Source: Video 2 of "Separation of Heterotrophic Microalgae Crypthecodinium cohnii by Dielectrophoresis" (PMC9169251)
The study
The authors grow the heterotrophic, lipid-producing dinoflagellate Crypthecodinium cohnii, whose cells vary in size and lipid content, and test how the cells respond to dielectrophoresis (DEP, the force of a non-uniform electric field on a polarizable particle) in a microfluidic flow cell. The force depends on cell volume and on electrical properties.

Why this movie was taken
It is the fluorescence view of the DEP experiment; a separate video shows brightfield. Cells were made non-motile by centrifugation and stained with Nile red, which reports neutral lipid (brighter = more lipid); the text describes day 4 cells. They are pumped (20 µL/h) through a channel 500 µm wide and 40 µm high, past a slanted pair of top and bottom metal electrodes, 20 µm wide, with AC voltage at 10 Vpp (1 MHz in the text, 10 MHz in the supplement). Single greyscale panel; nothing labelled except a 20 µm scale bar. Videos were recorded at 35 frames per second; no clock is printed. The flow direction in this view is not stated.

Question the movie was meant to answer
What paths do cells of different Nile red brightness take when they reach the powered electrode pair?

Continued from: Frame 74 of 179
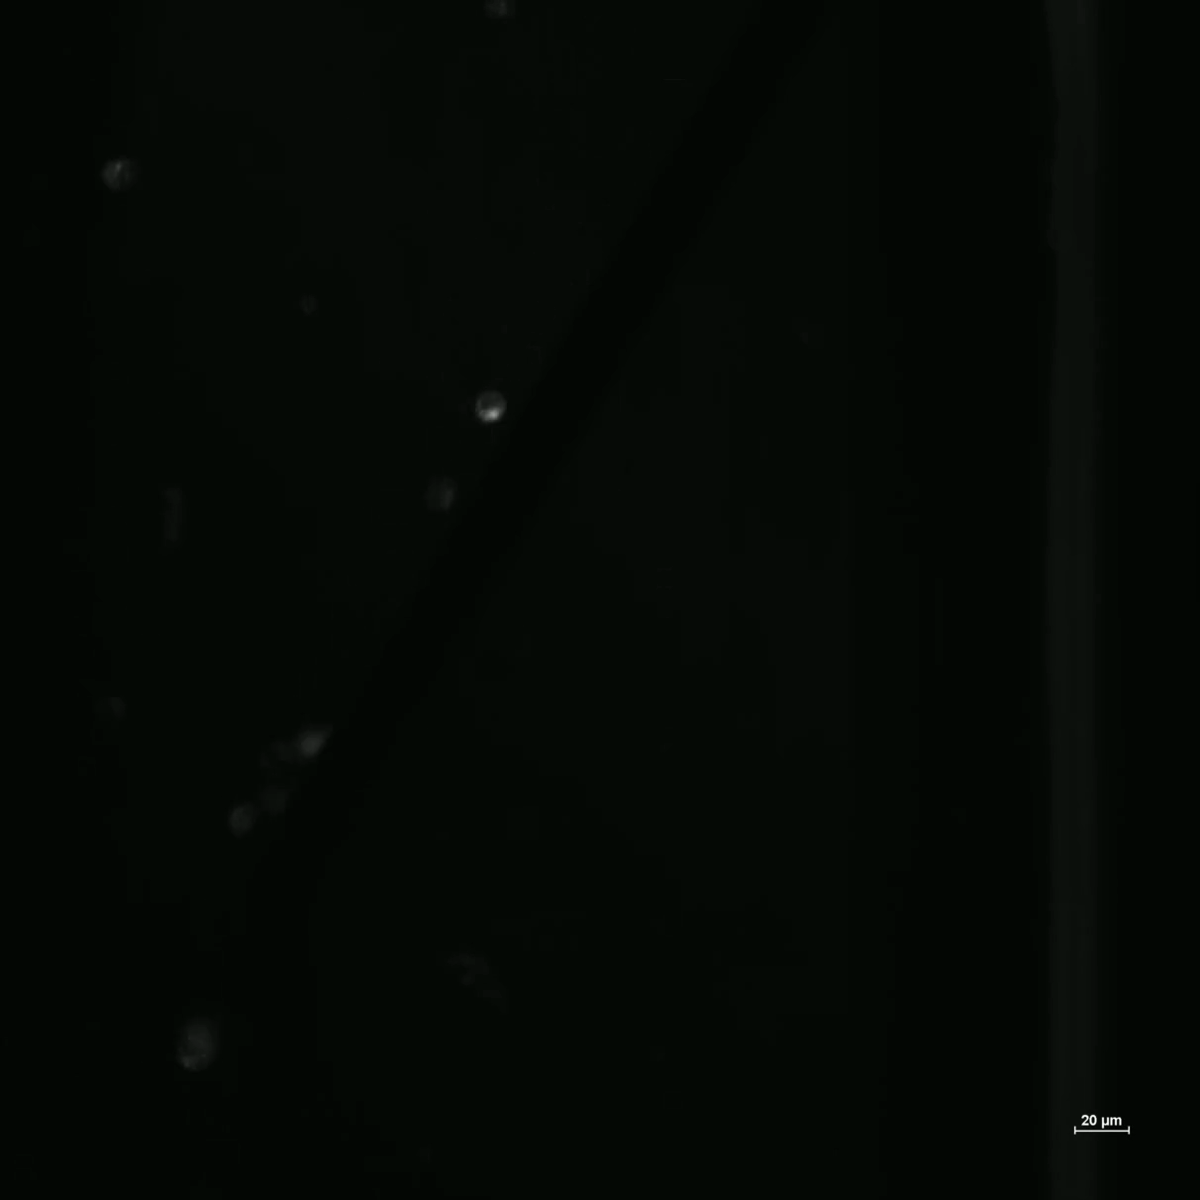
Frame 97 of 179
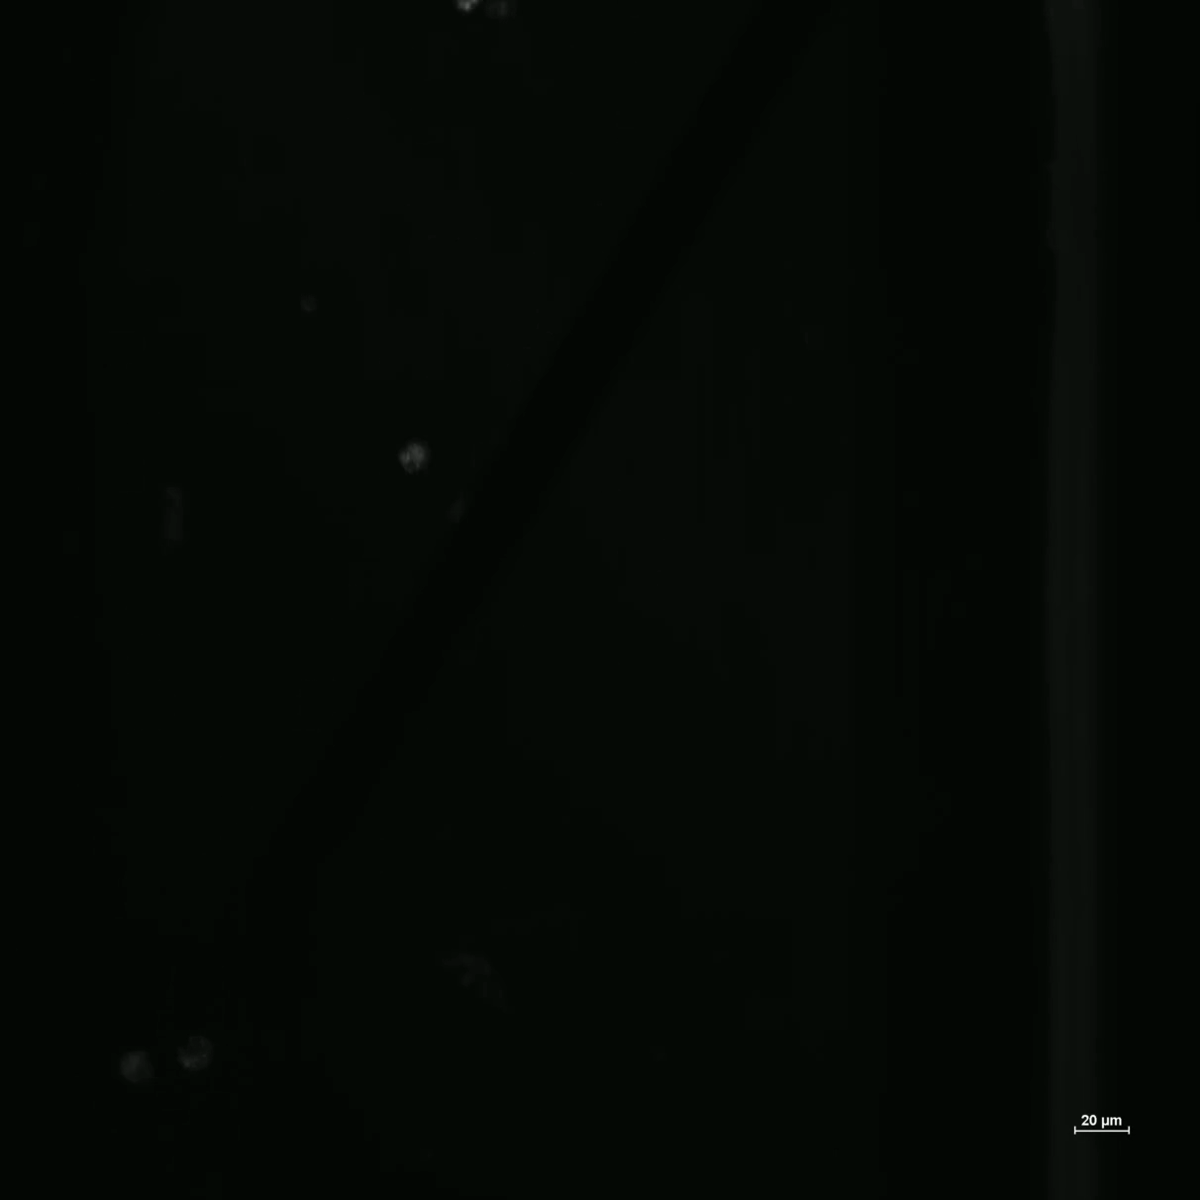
The field has now carried the second lipid-rich cell through the whole repulsion sequence. It slides along the slant at about 30°, quickens from roughly 24 µm to over 30 µm per 57 ms, then turns straight downstream without crossing. The dimmer cell ahead follows the same route, so two large Nile red-positive stores have now failed to prevent deflection.

Speeding up is not unique to edge-sliding cells, however. A cell far from the slant runs straight yet quickens from about 20 to 33 µm, while another free cell stays near 20 µm. A change of height in the flow, rather than a pump surge, probably explains this.

A noticeably smaller, dim cell, about 8 µm across, overtakes that slower free cell. The field does turn it: it follows the edge at about 25–27°, slightly less than the slant's 30°, so it creeps toward the metal as it quickens to about 39 µm and fades into the electrode edge. Its small volume should weaken repulsion, making it a candidate for leakage, but no crossing is visible yet.

The immobile cell remains. One released cell slows to about 10 µm per 57 ms and bends around it before moving on, so the two meet at about the same height but do not stick.

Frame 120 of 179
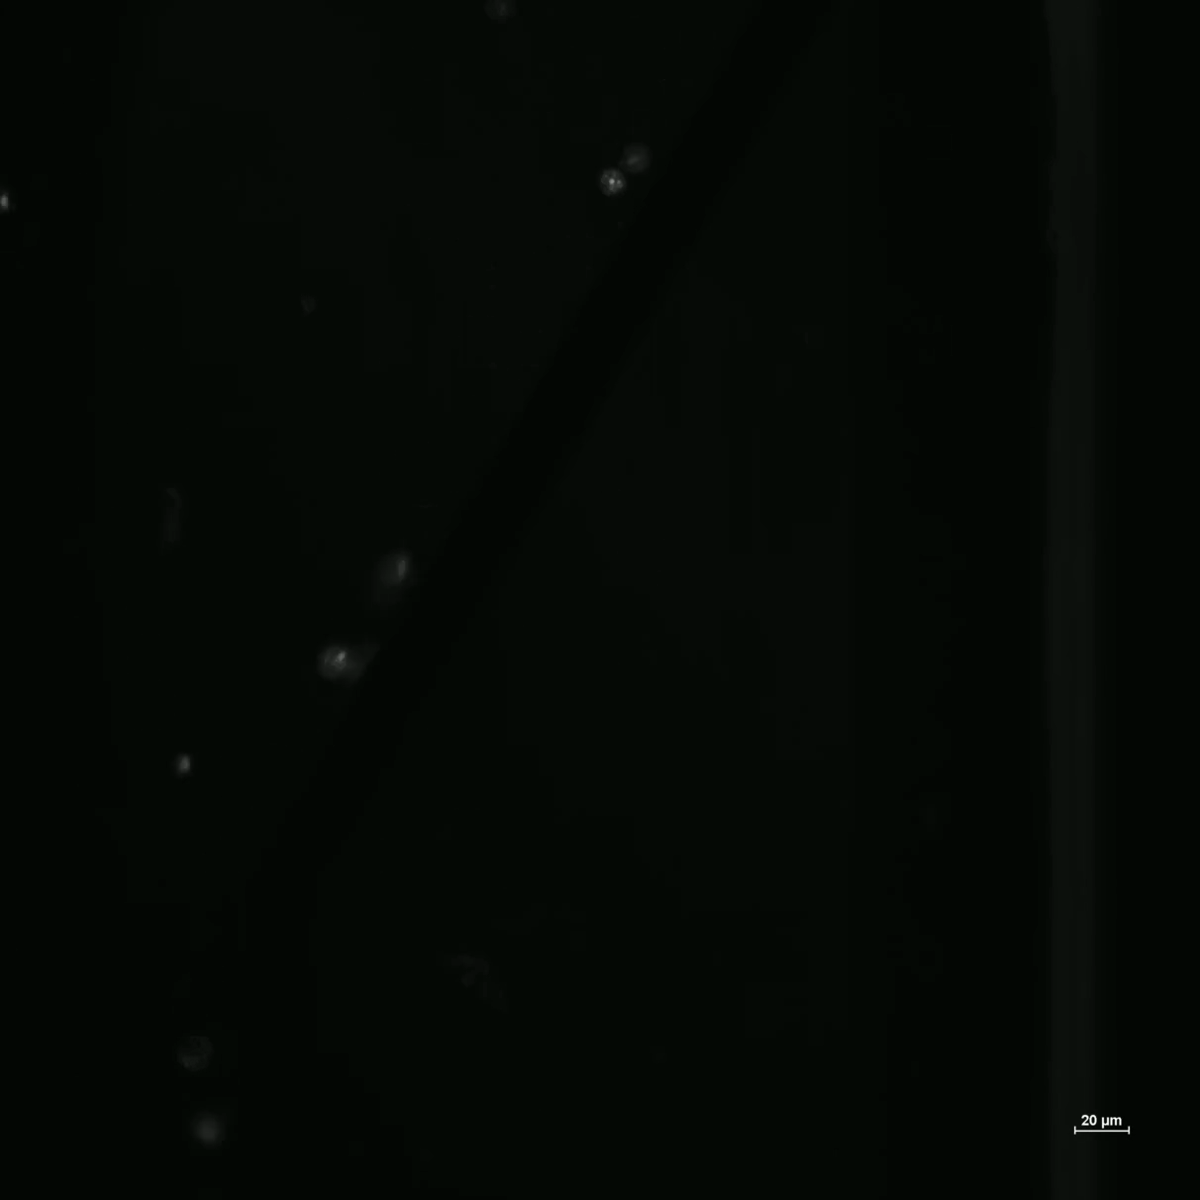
The electrodes repel most cells, but leakage is now much firmer. The small, dim cell last seen at the electrode edge reappears beyond it almost at once, running nearly straight downstream at about 50 µm per 57 ms. Negative DEP falls with cell volume while drag falls only with radius [PMC7570220], so small size and fast flow would favour escape. Before it blurred it showed a weak but definite lipid patch, so it was not empty of stained lipid.

The slower free cell instead turns from about 9° to 30° on nearing the slant, slides at 19–29 µm, then straightens after release. It passes the immobile cell there without sticking.

A group of cells gathers in the lane. The edge-side members catch the leader, and two now overlap, one blurred, so they probably ride at different heights.

One brightly speckled cell stops beside the electrode and keeps both place and orientation while others slide past, suggesting adhesion to a channel surface rather than sustained electrical trapping. Another cell now nearly touches it.

A small, bright cell runs straight, far from the slant, so it doesn't test whether small lipid-rich cells escape.

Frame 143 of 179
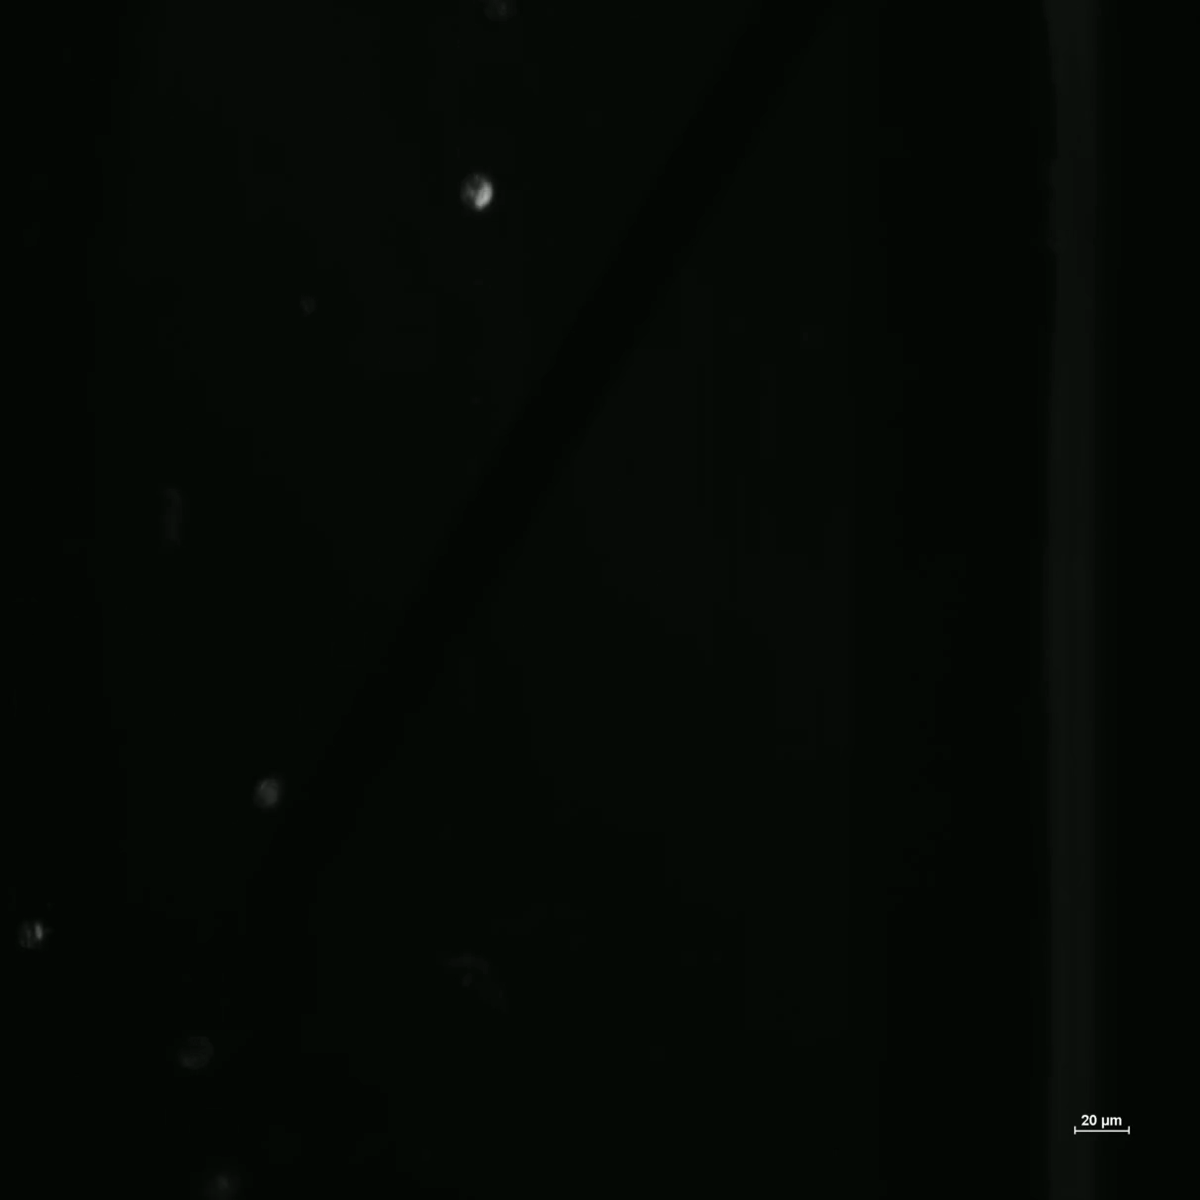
The slanted electrode repels every cell seen reaching it in this interval. None is seen beyond it, though about 0.66 s is too short to say leakage has stopped.

On the far side of the channel, a cell with several bright droplets gives an unplanned comparison. It flows almost straight at about 21–25 µm per 57 ms, vanishes for about 0.1 s where the brightfield view of this device shows the funnel's opposite metal arm, and reappears beyond it on the same line. In the brightfield movie, full-sized cells also pass straight under that arm, so it probably carries little or no field. Flow alone therefore takes stained cells straight under metal, and the sideways slide at the slant needs the field. This is not evidence that lipid helps a cell escape.

The speckled cell moves off, so the adhesion was at most weak and temporary. It covers only about 21 µm in the first 114 ms, then about 45 µm in the next, sliding parallel to the edge at roughly 30°. A dim cell slips past on its electrode side just as it starts, so contact or displaced fluid may have dislodged it. That dim, blurred cell slides at about 36–44 µm per 57 ms and is released without crossing, so speed and faint signal do not guarantee escape.

The gathered cells leave downstream, while the immobile cell stays. A third lipid-rich cell, its large globule turning, enters straight at about 25 µm per 57 ms and remains roughly 100 µm short of the electrode, still untested.

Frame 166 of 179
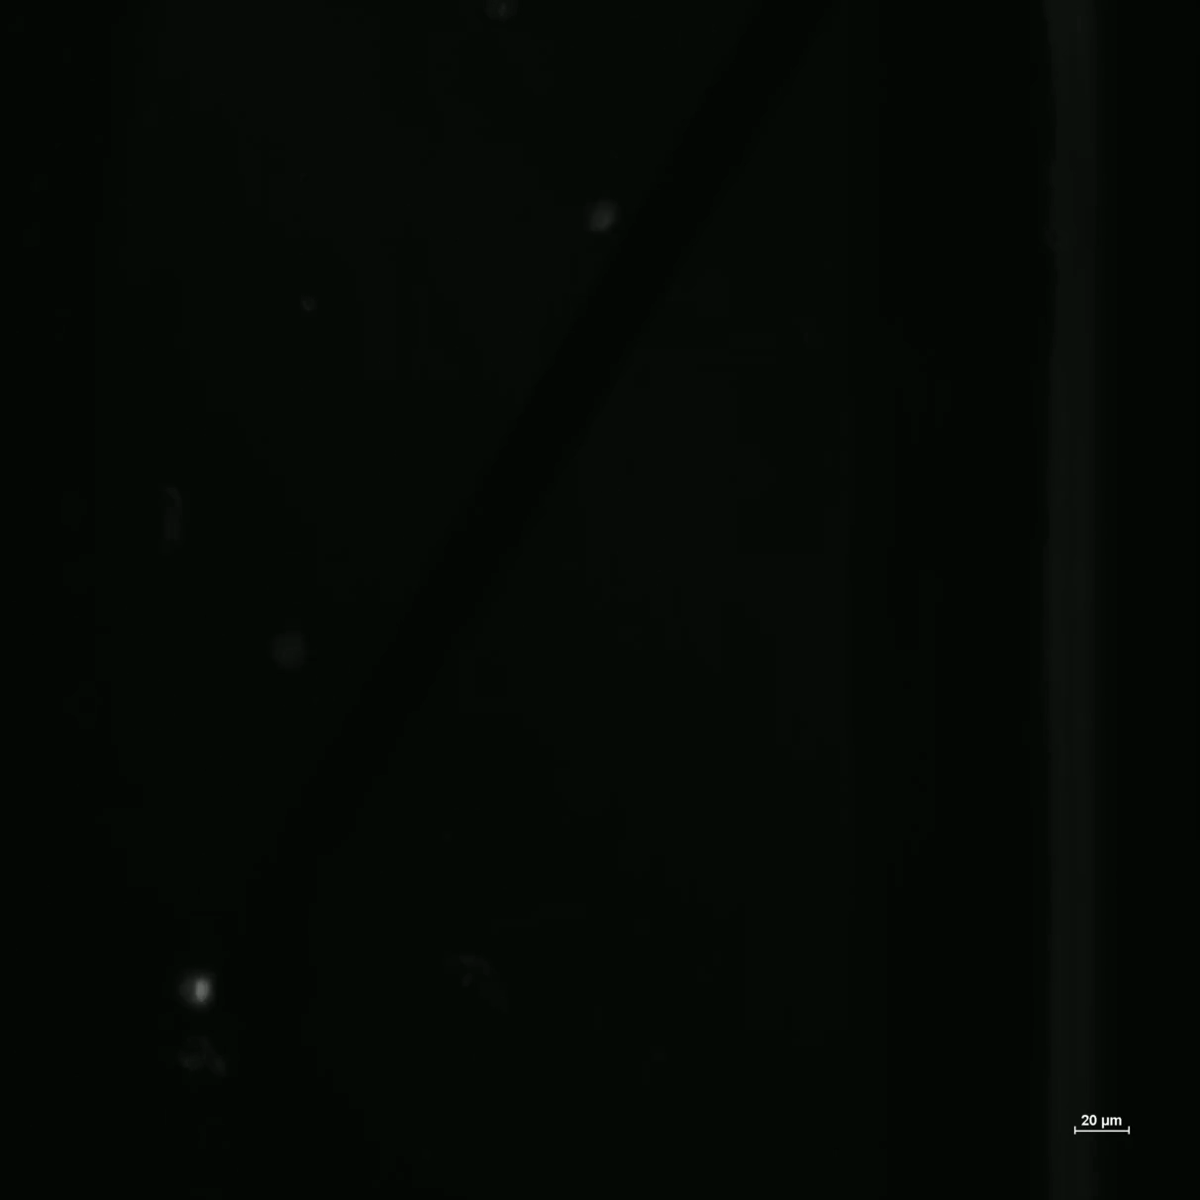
The field has now taken a third lipid-rich cell through deflection and the beginning of release. It comes in nearly straight at about 24–27 µm per 57 ms, turns to roughly 30° to the flow as it nears the electrode, slides parallel to the edge while quickening to about 34 µm, then straightens to about 14° past the slant. Three large Nile red-positive stores have therefore failed to prevent repulsion. A much dimmer newcomer slides along the same edge at about 28°, so brightness still doesn't separate paths.

A small cell runs straight at about 37 µm per 57 ms, overtaking the lipid-rich cell without reaching the slant, so size-dependent escape remains untested here. It slows only modestly as it passes close beside the immobile cell.

Another dim, blurred cell enters fast and holds about 49 µm per 57 ms on a straight path. It is still short of the strong field, so its response is not yet tested. No crossing is seen.

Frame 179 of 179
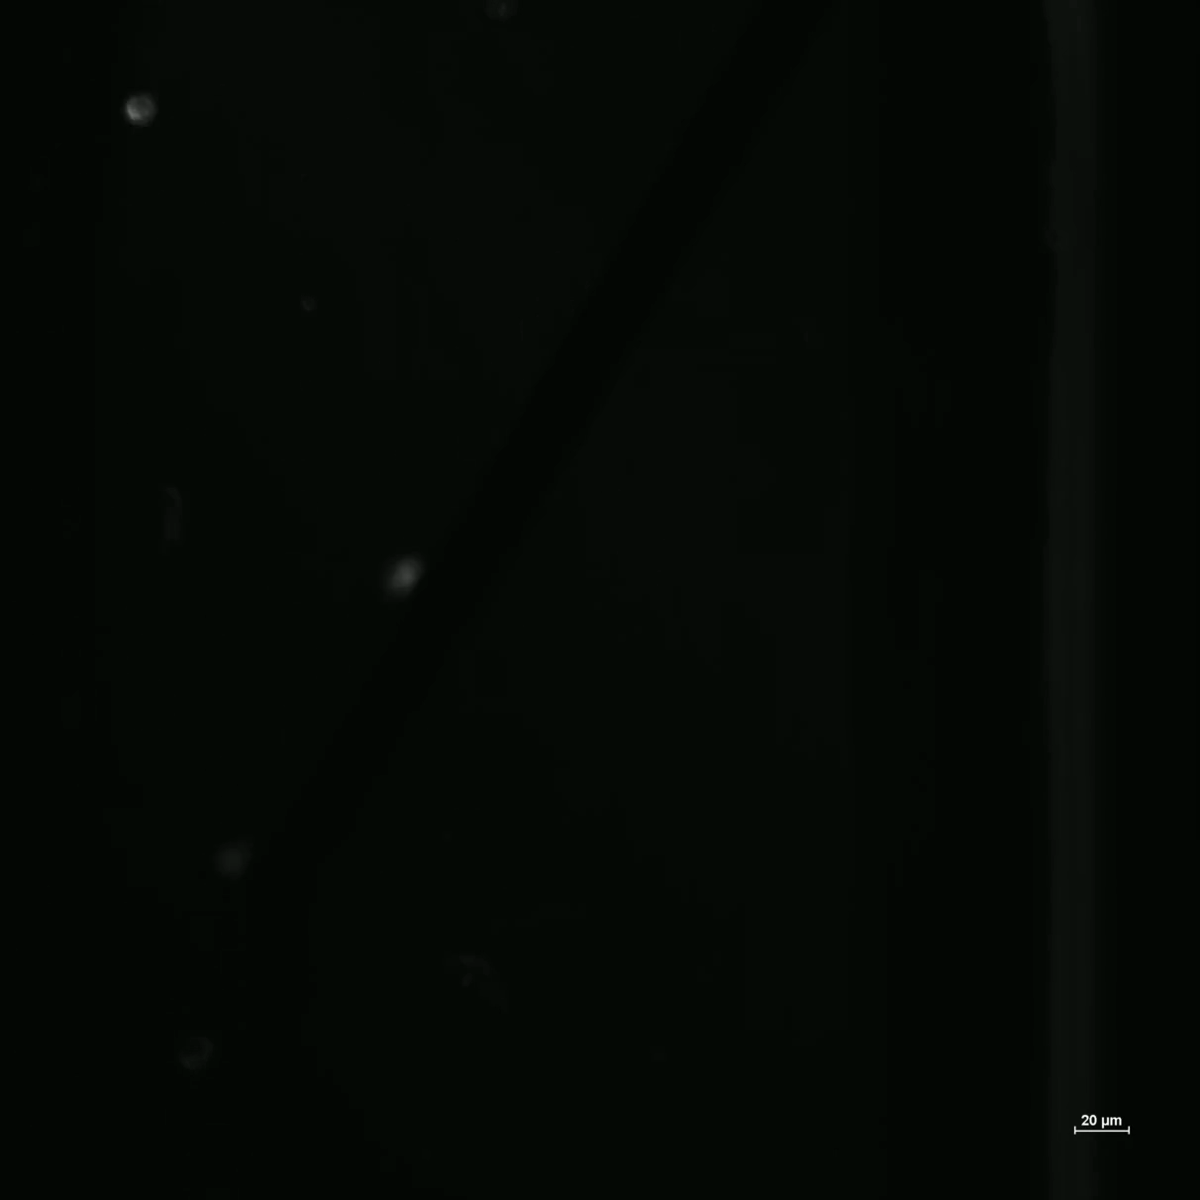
The electrodes are steering a fourth lipid-rich cell, one with a concentrated globule, parallel to a dimmer cell ahead. Both slide at about 28–31° to the flow, covering roughly 40 and 37 µm per 57 ms, and neither crosses before the movie ends mid-slant. All tracked cells jump farther in the last step, so uneven frame timing is likelier than acceleration. The globule blurs along the way, consistent with a change of height.

The third lipid-rich cell leaves downstream, overlapping the immobile cell without sticking, so the two are probably at different heights. The small cell beside it also moves off straight.

The dim, blurred cell keeps its pace of about 47 µm per 57 ms and bends by about 10° as it meets the end of the slant. It dims while skimming the inner edge of the metal, then reappears in line with that edge rather than beyond the far one, so it probably did not cross. Even a fast, faint cell is turned when it meets only the last of the slant.

Overall, proximity explains the paths better than Nile red brightness. Faint cells probably leak, but why remains open. A last cell with crescent-shaped lipid stain is still far from the field.

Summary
Nile red-stained *C. cohnii* cells that cannot swim are carried by flow to slanted electrodes. Their paths fit negative DEP: cells polarize less than the medium and are pushed from the strong field. Flow then carries them along the upstream edge until the slant ends. Times assume 35 frames per second; some frames are repeated, so timing is slightly uneven.

The first lipid-rich cell drifted nearly straight, began turning at about 0.29 s, ran parallel to the edge by 0.49 s and straightened from 0.74 s. A dimmer attached pair followed the same course. A second lipid-rich cell was deflected and released between about 2.0 and 2.7 s, and a third by 4.7 s. A fourth was still sliding when the movie ended at 5.1 s.

Exclusion at the slant was incomplete: about six faint, fast cells appeared beyond it between 0.57 and 2.8 s, the last a small one. Cells bunched along the slant but usually separated after release; one stopped just past its end from 1.4 s and stayed there.

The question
The movie answers this partly. Bright and dim cells mostly share one path: straight approach, a slide at roughly 28–31° to the flow without crossing, then a turn downstream. Frames 11–28 show this best, with frames 74–97 and 143–166 repeating it for other lipid-rich cells; frame 179 shows the fourth in mid-slide. No clearly lipid-rich cell was seen crossing the slant. About six faint cells probably crossed it (reappearing at frames 21, 34, 44, 52, 68 and 99), though the metal hides the passage. Their summed Nile red signal is about a third or less of that of most sliding cells, but similarly faint cells were also held, so faintness does not decide escape. A droplet-bearing cell (frames 136–141) and a few faint ones pass straight under the funnel's opposite arm, which also fails to deflect cells in brightfield and is probably unpowered. This serves as a rough comparison for flow without field. Few bright cells, unknown heights and varied sizes still prevent separating a lipid effect from size or position. In another microalga, DEP differed with lipid content mainly at 100–800 kHz and responses were weak at 1–30 MHz [PMC8471556], so little difference here would not be surprising.

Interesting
First, lipid is packaged differently: some cells carry one dominant globule, others speckles or crescents (frames 1, 11, 179). This could reflect droplet fusion or different storage stages. I am confident of the difference, but not its cause; tumbling changes the view. Confocal time courses with droplet and DNA stains would test it.

Second, two small, dim cells stay joined while pivoting and tipping (frames 1–28). They could be daughters that have not separated, sharing a divided lipid store, or adhering cells. Attachment is fairly certain, kinship is a guess. DNA and cell-wall staining, with time-lapse imaging of dividing cysts, would distinguish these.

Third, the probable escapees are faint, and some are small. One about 8 µm across first slid along the edge at slightly less than the slant's angle while speeding up, then slipped through (frames 89–107); others approached almost straight (frames 32–44, 51–68). Drag in the fast mid-height flow may overcome repulsion, especially in small cells, since this force scales with volume and drag with radius [PMC7570220]. Young, lipid-poor or membrane-damaged cells could also be weakly repelled. Confidence in the cause is low. Collecting both outlets and measuring size, viability and lipid per cell, with height-focused flow, would test this.

